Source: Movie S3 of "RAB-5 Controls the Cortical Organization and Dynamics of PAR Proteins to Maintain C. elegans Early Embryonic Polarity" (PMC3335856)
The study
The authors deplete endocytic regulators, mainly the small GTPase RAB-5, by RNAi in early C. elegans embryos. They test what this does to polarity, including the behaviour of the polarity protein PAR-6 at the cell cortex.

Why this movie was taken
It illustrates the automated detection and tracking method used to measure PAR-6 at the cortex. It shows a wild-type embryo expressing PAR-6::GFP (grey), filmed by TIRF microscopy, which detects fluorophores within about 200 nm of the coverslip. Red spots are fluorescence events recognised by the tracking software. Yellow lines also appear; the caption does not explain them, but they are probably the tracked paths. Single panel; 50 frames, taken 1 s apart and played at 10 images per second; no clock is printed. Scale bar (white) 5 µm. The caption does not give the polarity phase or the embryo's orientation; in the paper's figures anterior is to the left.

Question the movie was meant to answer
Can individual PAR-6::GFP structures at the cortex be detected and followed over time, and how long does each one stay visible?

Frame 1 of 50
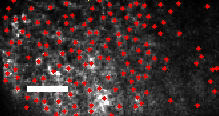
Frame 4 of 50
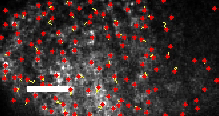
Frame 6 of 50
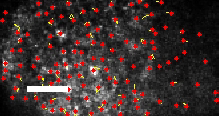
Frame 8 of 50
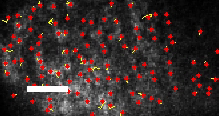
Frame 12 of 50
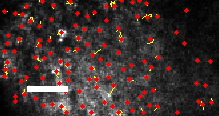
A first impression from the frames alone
One PAR-6 site seems to stay active for 20 s or more, longer than the 8–10 s lifetimes in the notes. Seen: a bright cluster is present here in frames 1–3. A detection falls within about half a micrometre of the same place in nearly every displayed frame to about frame 24, and the path builds into a tight zigzag that moves little. Bright compact signal returns in frames 12, 17–19, 22, 30–31, 34 and 41, at most about 0.5–1 µm from the starting position. A partner about 1.2 µm away is detected alongside it in frames 13–23. Inference: the site outlasts its bright phases, so it may be an anchored scaffold (perhaps oligomeric PAR-3) whose PAR-6 load fluctuates. A single threshold-based duration would split this into many short events and miss the longer timescale. Detections are dense, so chance linking is the main rival, though repeated bright signal in one place is harder to explain by chance.

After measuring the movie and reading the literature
One polarity-protein spot persists over 20 seconds
In one worm embryo, a PAR-6 spot at the surface really lasts more than 20 seconds and signal then continues about half a micrometre away, but the original study already plots spots that last this long, and nothing here tests whether a fixed anchor sits beneath it.

What cannot be tested comes first: the movie has no PAR-3 or membrane channel, and red marks cover the brightest pixels. So an anchored scaffold with a fluctuating PAR-6 load can be neither shown nor excluded. Everything below concerns one site in one embryo.

PAR-6 is an anterior polarity protein found in short-lived puncta at the cortex of the worm zygote. The first reader saw a site active for 20 s or more, with returns until frame 41.

The early part holds. A detection lies within half a micrometre of one point in 22 of the first 24 frames, which about 0.5% of positions in the bright domain match over frames 1-26, or 4-5% after allowing for choice of the best point. The movie's own yellow path lasts at least 20 s there and is gone at frame 27. Linking at 5 px gives one track and at 4 px two; time-shuffled detections almost never give tracks of 20 s.

The late part is mixed. The original point is ordinary after frame 26: 4 of 16 frames with a detection against 4.6 at random. But a point 0.6 µm to the left has a detection in 13 of 16 frames, which 1.6% of positions match, and is bright in 11 of 16. Choosing the best point nearby, 9.6% of places do as well. A wider window had ranked it lower, at the 86-90th percentile. The left point was already bright in 13 of the first 26 frames, so two neighbouring puncta seem likelier than one that moved, but I cannot separate them.

Flicker at the site is no larger than at similarly bright places and shows no sustained on and off phases.

A lifetime over 20 s is not unusual. All five other movies opened contain such tracks, with none after shuffling; the actin-marker movie has 60. Recurrence after a spot is lost exceeds control for up to about 12 s in S2 and S5, weakly in S1 and S4, and similarly in the actin marker, so it is not specific to PAR-6.

The source paper's 8-10 s values are means, and its Fig. 3C plots lifetimes to 30 s with visible bars beyond 20 s. Later work describes PAR-3-dependent PAR-6 clusters and exchange within PAR-3 oligomers; filopodia are another possible identity.

Verdict: a real punctum of about 22-26 s, within the source distribution, next to a persistent neighbour; cause untested.

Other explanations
(1) Anchored scaffold (PAR-3?) with fluctuating PAR-6 load. For: steady position to frame 24, continued local signal to about frame 42, published PAR-3-dependent PAR-6 clusters. In S2 and S5 recurrence after track loss exceeds control (S2 0.188 v 0.050 at 3 s, 0.100 v 0.075 at 12 s; S5 0.201 v 0.075 at 3 s, 0.204 v 0.108 at 8 s, 0.153 v 0.090 at 12 s). Against: S1 and S4 are weak and near control by 8-12 s; the dMoe::GFP movie shows similar recurrence (0.145 v 0.062 at 3 s, 0.097 v 0.055 at 12 s); ordinary flicker; signal leaves the original position. About 15%. (2) One structure that moves about 0.6 µm at frame 25-27. Not excluded; about 25-30%. (3) Chance linking of dense detections (95-136 per frame; sensitive settings). Against for frames 1-24: checks. About 5%. (4) Filopodium, fold or actin patch carrying PAR-6: similar tail in dMoe, 38.7% of PAR-6 puncta co-localize with dMoe, filopodia make anterior foci. Not excluded. (5) Drift or focus: shift at most 1.5 px; correlation of the site with whole-field contrast is 0.25 in frames 1-26 but 0.54 over all 50 frames, partly shared bleaching or focus.

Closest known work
PMC3335856 (source, opened): nearest; its histogram already covers punctum lifetimes of 20-30 s; it does not follow a fixed site. PMC5563072 (passages opened): PAR-6 in PAR-3-dependent clusters and a diffuse CDC-42 pool, with cycling of PAR-6/PKC-3 between them; the same scaffold idea, without single-site flicker in the passages read. PMC11383301 (passages opened): PAR-3 oligomers with rapid subunit exchange and negligible dissociation above 3 subunits; PAR-3 rather than PAR-6. PMC6679585 (passages opened): some anterior foci are filopodia. PMC10238861 (abstract only): PAR-3 cluster size and coupling to flow. Left as new: only the unproven idea that one PAR-6 site outlasts its own bright phases.

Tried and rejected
My first draft said the late returns were ordinary, from an 11 px window; the fixed-position test went against that, and the claim is withdrawn. Matching the main movie to S1/S2 for overlay-free pixels: no consistent match. First drift script failed on a function argument and was redone. Loose linking rejected. The claim that a threshold would split this site into many short events: the movie's own path spans at least 20 s unsplit, although my 4 px linking splits it once. Not run: membrane-marker control (none available; dMoe marks actin).

